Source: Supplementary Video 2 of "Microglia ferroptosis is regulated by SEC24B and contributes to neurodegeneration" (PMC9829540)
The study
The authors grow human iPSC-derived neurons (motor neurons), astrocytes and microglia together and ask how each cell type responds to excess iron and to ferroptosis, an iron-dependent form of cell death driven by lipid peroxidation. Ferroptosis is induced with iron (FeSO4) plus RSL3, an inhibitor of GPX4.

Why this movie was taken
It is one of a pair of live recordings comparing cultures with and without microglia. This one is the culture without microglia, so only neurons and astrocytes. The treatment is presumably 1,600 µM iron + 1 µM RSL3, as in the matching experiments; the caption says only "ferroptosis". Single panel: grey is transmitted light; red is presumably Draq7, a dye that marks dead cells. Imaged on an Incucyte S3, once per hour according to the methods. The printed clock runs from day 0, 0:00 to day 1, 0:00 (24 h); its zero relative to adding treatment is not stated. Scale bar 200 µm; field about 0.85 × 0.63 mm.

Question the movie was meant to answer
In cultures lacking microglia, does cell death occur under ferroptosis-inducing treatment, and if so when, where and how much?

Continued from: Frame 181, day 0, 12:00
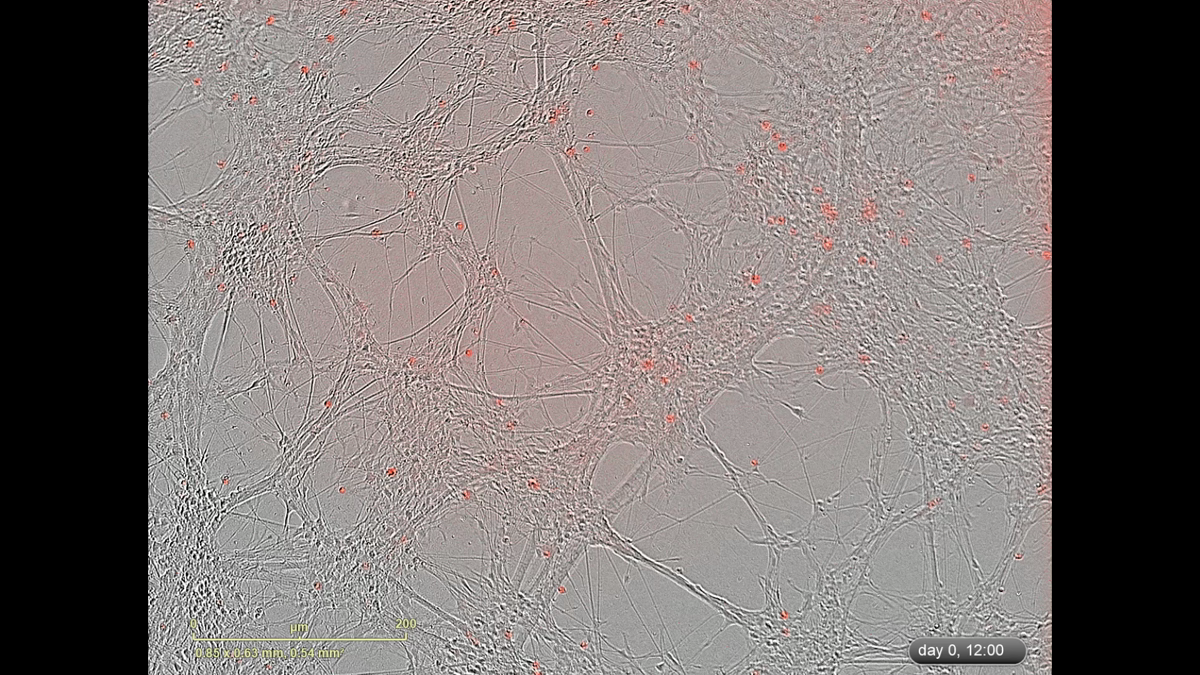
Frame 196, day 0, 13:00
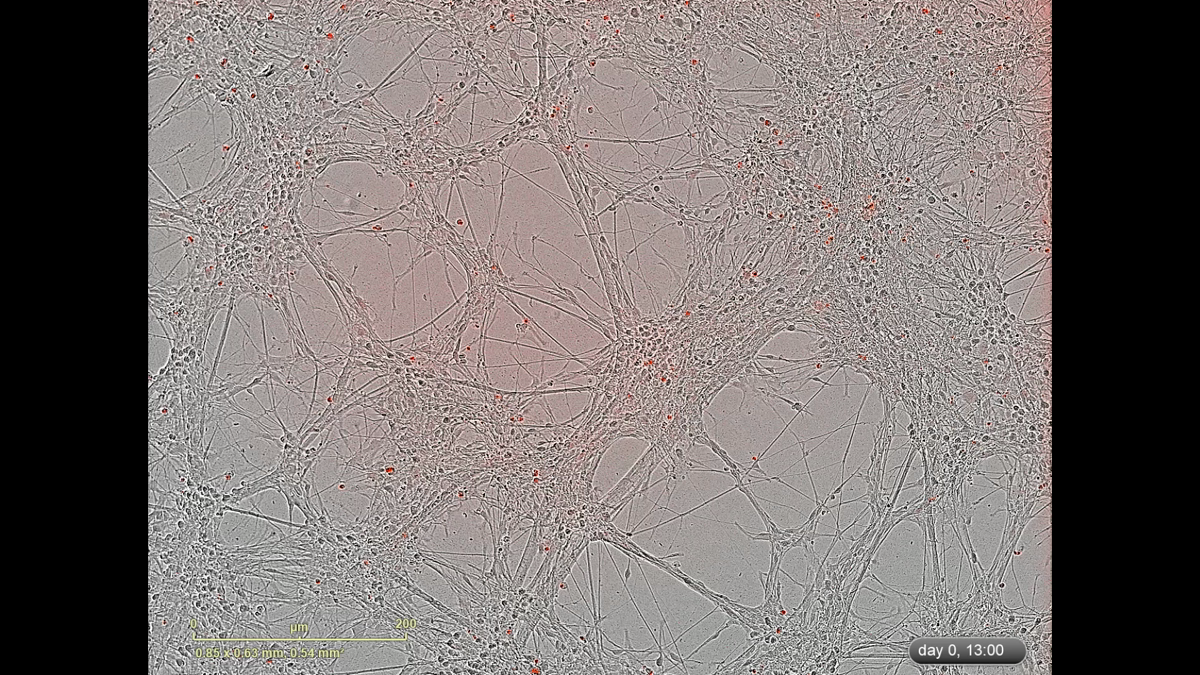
Neurons and astrocytes are still excluding Draq7 in most cases, and the thirteenth hour brings no clear wave of membrane rupture. Seen as sharply as at 11:00, the culture holds about the same number of dye-positive nuclei. In the dense tract, the paired clusters, the row of three and the isolated dead nuclei all persist, and their tightening into small spots is focus rather than nuclei breaking up.

The clear addition is in the central gap, where the small body that was faintly stained at 12:00 is now plainly positive. It was already on this neurite before it stained, so it is a cell dying in place rather than a loose corpse drifting in. A larger, unstained and irregular cell body lies against it.

In the large gap, the rounded bodies clustered at the star-shaped neurite junction have strung out along its arms, and the junction itself has been drawn toward the neighbouring bundle, by roughly 10 µm since 11:00. The neurites remain continuous, so this looks like tension and bundling rather than fragmentation. If treatment is acting, any lipid peroxidation is probably still short of membrane failure in most cells.

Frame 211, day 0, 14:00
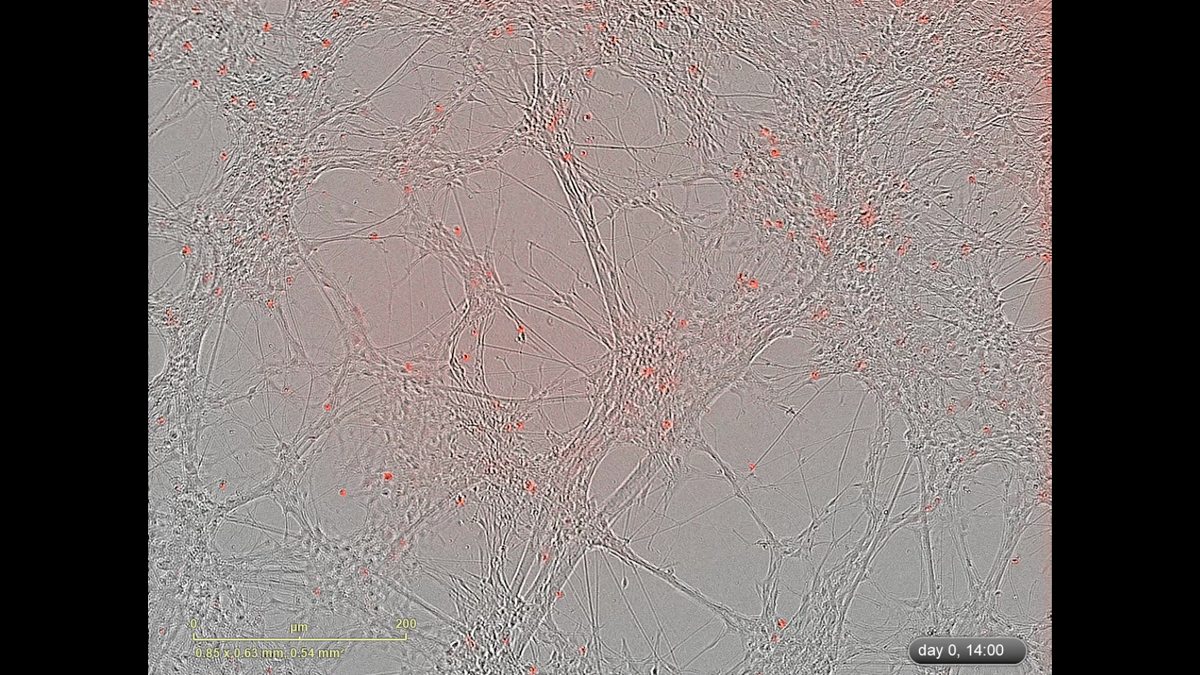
Most neurons and astrocytes still resist membrane rupture at fourteen hours, but a slow trickle of deaths is becoming recognisable. A handful of nuclei, along the bundles beside and below the central gap and in the tract opposite the dense one, are clearly brighter than at 12:00, when focus was comparably soft. At the border of the dense tract, one long-dead nucleus now has a dye-positive neighbour among the unstained bodies crowded against it. Elsewhere in that tract the paired clusters and isolated dead nuclei keep their arrangement, and their broader look is explained by focus.

The dead cell in the central gap has stayed on its neurite. The unstained cell beside it has drawn up into a compact, rounded body, which could be a cell in trouble whose membrane has not yet failed. In the large gap, the smooth spindle-shaped cell has become smaller and irregular, also without dye.

In other cells, rounding precedes final membrane breakdown in ferroptosis (PMC8167089), but other stresses round cells too. If the treatment is acting, peroxidation has not yet overwhelmed most membranes.

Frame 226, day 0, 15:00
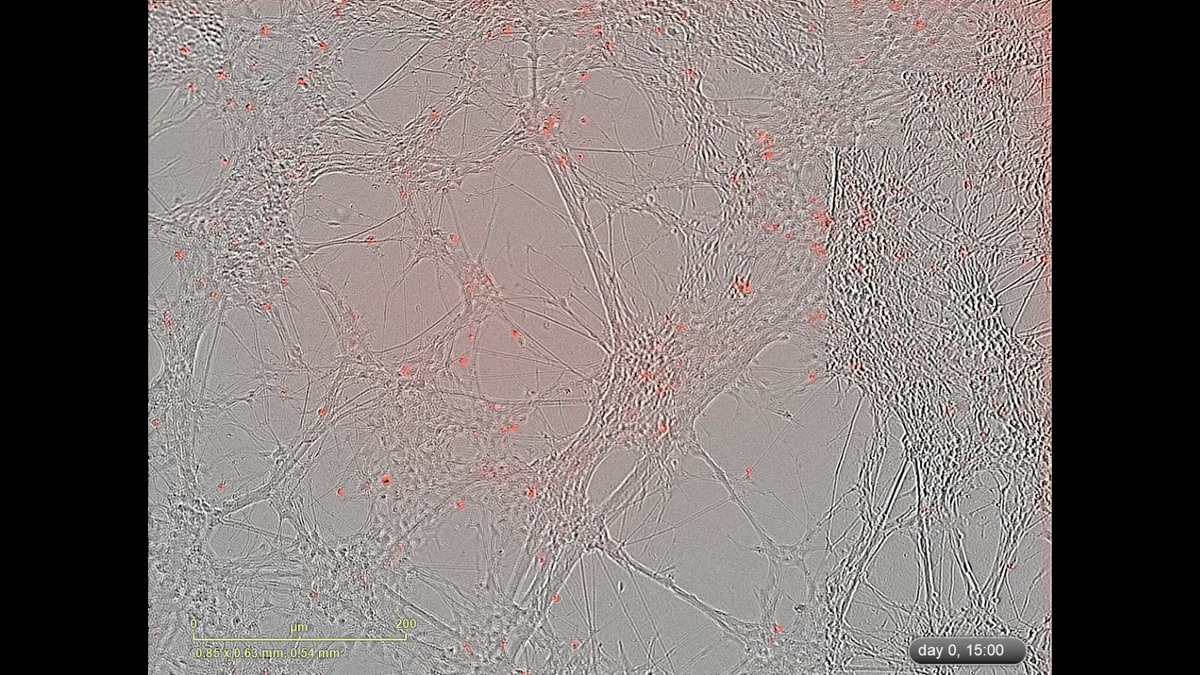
Most neurons and astrocytes still hold their membranes closed against Draq7 at fifteen hours, and there is no wave. The slow, scattered accumulation continues. At the border of the dense tract, the dye-positive neighbour seen at 14:00 has brightened beside the older dead nucleus, so the two now overlap. The other clusters, the pairs and the isolated dead nuclei beside the large gap match those of an hour ago once the field's small shift is allowed for. The dead cell in the central gap also remains on its neurite, with its compact, unstained neighbour still beside it.

The tract's cell bodies appear abruptly coarser, but the change stops at straight edges cutting through continuous tissue, so it is imaging rather than swelling. Neurites leaving the tract remain straight and continuous, and the thin one ending at a dead cell in the large gap persists, though fainter. The star-shaped junction in that gap sits closer still to the neighbouring bundle, so the web there is being remodelled.

If treatment is acting, most cells are probably still keeping peroxidation below the point of rupture, while a few fail one at a time.

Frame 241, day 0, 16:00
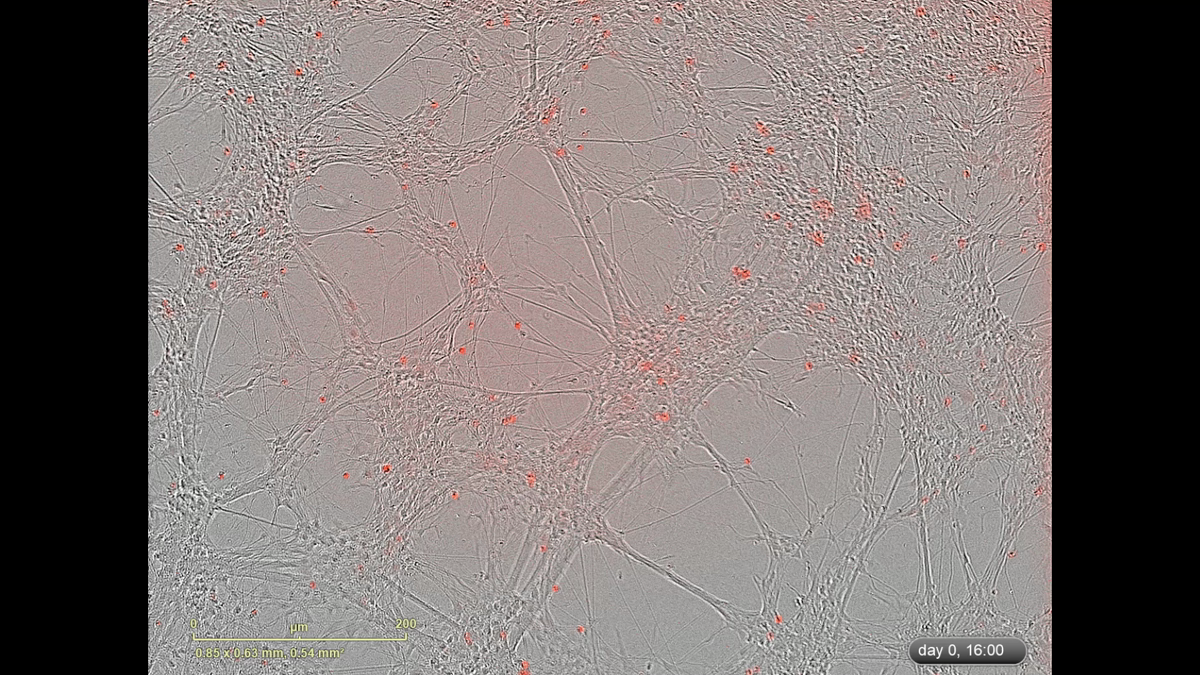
Most neurons and astrocytes still keep Draq7 out at sixteen hours, and there is still no wave of membrane rupture, but the trickle of deaths goes on. At the dense tract's border, the old dead nucleus and its newly stained neighbours have merged into one bright group, so cells lying against it have died within about two hours. A few positives in and below the tract on the opposite side are also stronger. The dense tract's paired clusters and the row beside them keep their arrangement. Its coarse relief and straight edges have vanished together, confirming that relief as imaging.

In the large gap, the spindle-shaped cell, smooth until 13:00, is now a frayed remnant at the end of its process, still without dye. It may have collapsed without the dye revealing it, or be retracting. The star-shaped junction has moved about 30 µm since 11:00 and is merging with the bundle beside it, carrying its cell bodies along; its radiating neurites remain continuous, so this is consolidation of the web rather than fragmentation. If treatment is acting, most cells are probably still keeping peroxidation below the rupture point.

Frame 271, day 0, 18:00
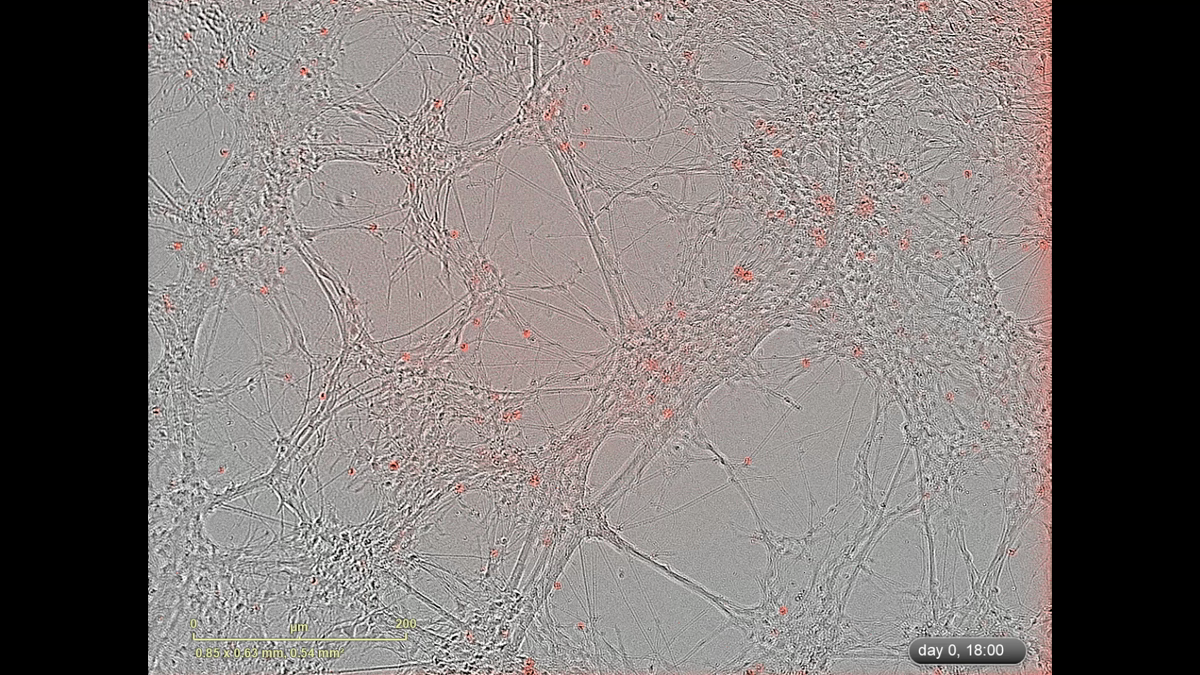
Most neurons and astrocytes are still keeping their membranes sealed against Draq7 at eighteen hours, and these two hours bring no wave of death. A few more cells have died: two nuclei on processes above the lower margin and at least one weak positive beyond the dense tract's clusters, where none was evident at 16:00. In the dense tract, the paired clusters, the neighbouring row and the bright group at its border keep their arrangement. The stronger haze at the culture's edge is background rather than death.

The tract's cell bodies now stand out as separate rounded forms, as at 11:00 and 13:00. Their neurites remain taut and most lack dye, so focus is still more likely than rounding.

The frayed remnant of the spindle-shaped cell in the large gap has neither visibly extended nor withdrawn. In the central gap, the dead cell has slid about 12 µm along its neurite relative to a nearby dead nucleus, taking its unstained neighbour with it, so it is attached to something that moves rather than fixed to the substrate. If treatment is acting, most cells probably still have peroxidation below the rupture point, although this dye cannot show sublethal damage.

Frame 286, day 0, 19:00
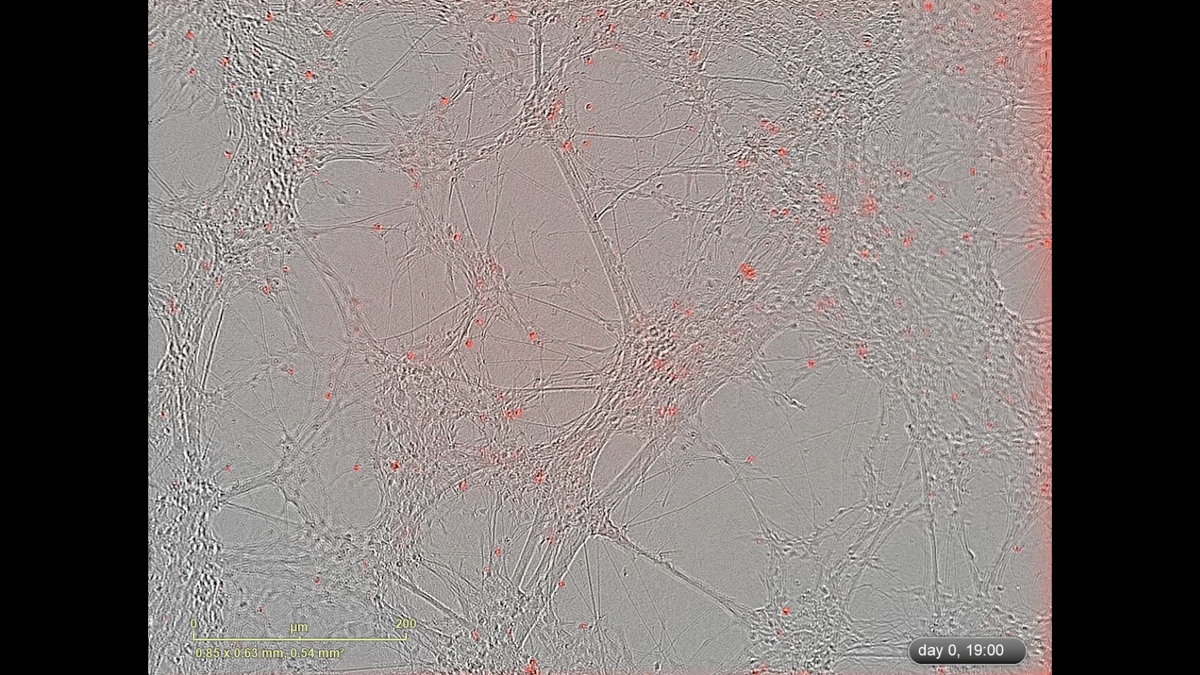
Neurons and astrocytes are mostly still holding their membranes closed at nineteen hours, with no wave of Draq7 uptake. In the dense tract, the two broad clusters, the bright group at the border and the scattered single nuclei keep their arrangement once the field's small shift is allowed for. The large pale patch above the large gap is an older death, faintly stained for many hours. A small nucleus in the tissue between the central junction and the dense tract is different: no dye was evident there earlier, even in the sharp views at 11:00 and 13:00, so it is probably a fresh death.

The rounded cell bodies seen in this tract at 18:00 have merged into a flatter texture, while those on the opposite side have coarsened. Straight edges cut through both areas, so this is imaging, and the earlier rounding was not a lasting response.

The dead cell in the central gap has slid about another 5 µm along its neurite. The frayed remnant of the spindle-shaped cell shows a clearer forked tip but has barely moved, and the main bundles remain continuous. If treatment is acting, most cells are probably still containing peroxidation short of rupture.

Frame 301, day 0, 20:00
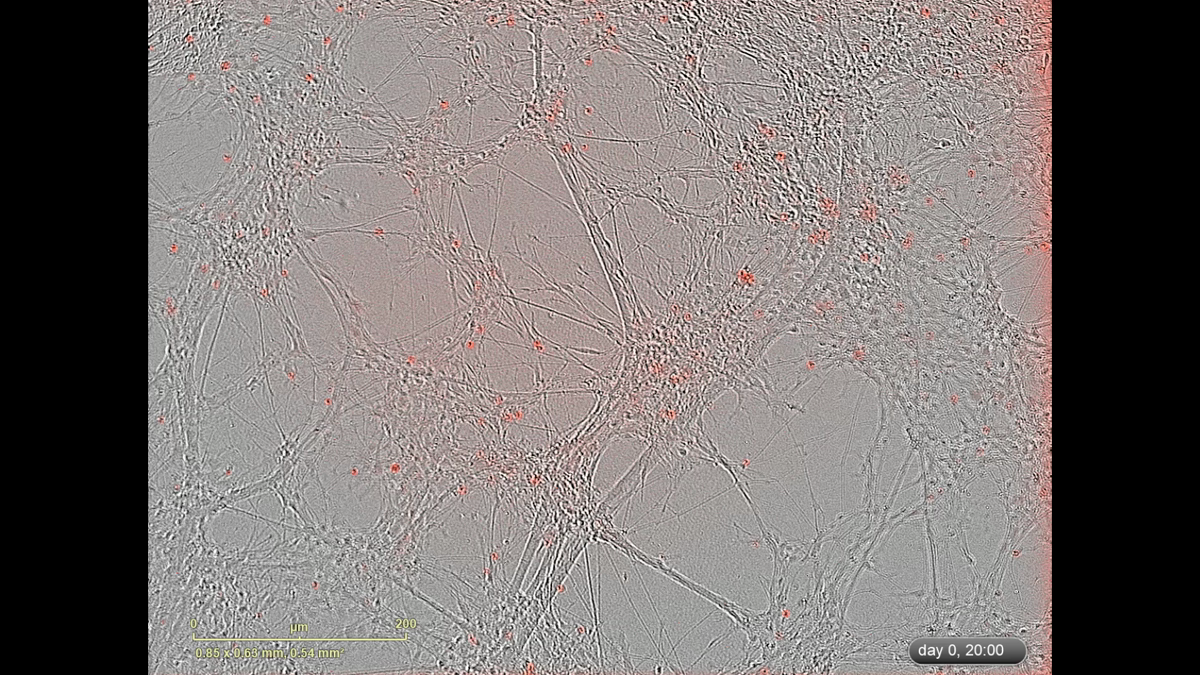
Most neurons and astrocytes are still keeping Draq7 out at twenty hours, with no wave of membrane rupture. In the dense tract, the broad clusters, the bright border group and the isolated dead nuclei keep their arrangement. The small nucleus that first stained at 19:00, between the central junction and this tract, has brightened, which supports a fresh death. One small group in the tract looks broader, but its cells' relief changed too, so added uptake is uncertain.

In the central gap, a second cell has died. The compact body lying against the dead cell, unstained when it rounded up around 14:00, now takes up Draq7. It had shrunk hours before its membrane failed, a delay the dye alone would have hidden. The first dead cell has slid roughly another 8 µm relative to a nearby dead nucleus, perhaps tugged by the neurites that hold the pair.

More free-ended neurites are visible in this gap, but whole bundles sharpened with them, so fragmentation is not established. The main bundles remain continuous. If treatment is acting, most cells are probably still limiting peroxidation before membranes fail, while individual cells go down one by one.

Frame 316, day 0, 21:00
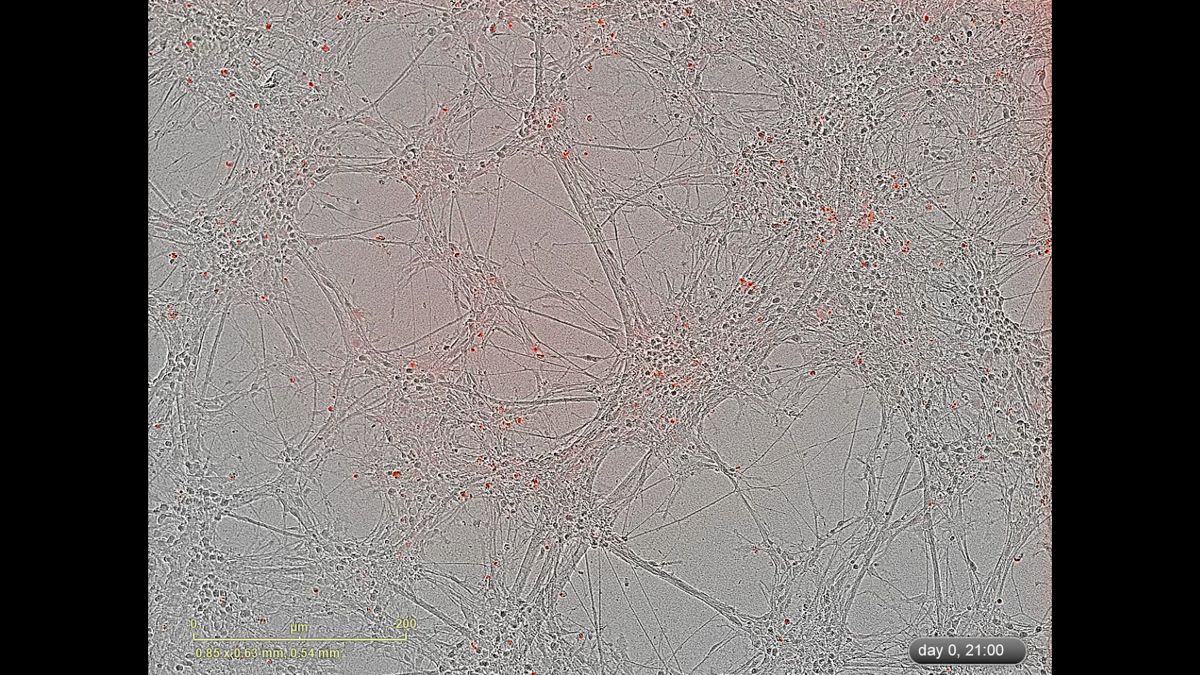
Most neurons and astrocytes are still excluding Draq7 at twenty-one hours, and this hour brings no wave of membrane rupture. Yet seen as sharply as at 13:00, the culture now shows about half as many dye-positive nuclei again, scattered through the dense tract, the central junction, the opposite tract and the bundles below the central gap. Death has therefore been accumulating cell by cell over these eight hours, too slowly to stand out from one hour to the next.

In the dense tract, the broad group that looked enlarged at 20:00 resolves into a few compact nuclei in the same place, so that change reflected focus. Many rounded cell bodies stand out again, mostly unstained and still joined to taut, continuous neurites, which fits sharper focus better than a collective rounding response.

A few larger, pale dye-positive patches stay diffuse while their neighbours sharpen. One, above the large gap, has been faintly positive for hours. These may be large, weakly stained nuclei, perhaps of astrocytes, or dead material at another depth; their faintness alone does not show fresh leakage. If treatment is acting, most cells probably still hold peroxidation below the rupture point.

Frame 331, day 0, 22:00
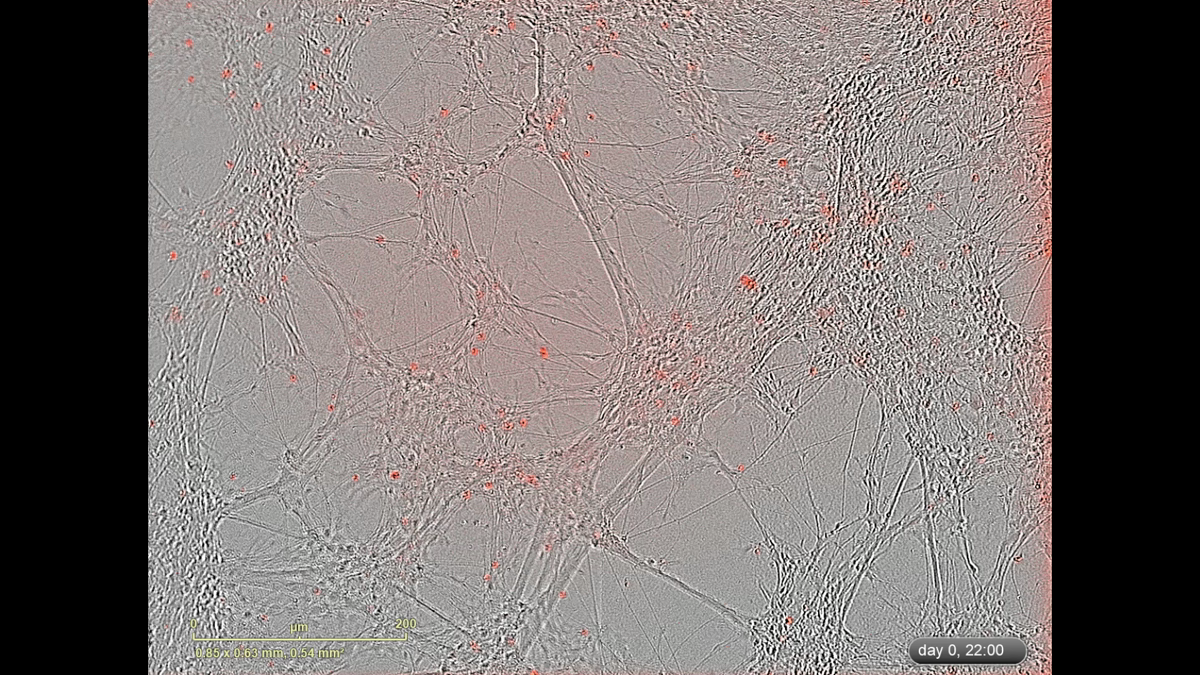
Most neurons and astrocytes are still keeping their membranes closed to Draq7 at twenty-two hours, and this hour adds no wave of death. In the dense tract, the compact dead nuclei seen at 21:00 have merged into broader patches in the same arrangement. The surrounding rounded cell bodies dissolved into coarse relief at the same time, so defocus explains this better than new leakage. The large pale patch above the large gap is still faint rather than brightening, which argues against a cell progressively filling with dye.

The two dead cells in the central gap now lie pressed together, both dye-positive, and the pair has shifted only a few micrometres. It is probably held by neurites and nudged as they move, since no engulfing cell is evident. In the large gap, the star-shaped web remains merged with its neighbouring bundle, with fine neurites still radiating from it. The main bundles still cross the gaps without collapse. If treatment is acting, most cells are probably still limiting peroxidation before rupture, though sublethal damage would not register.

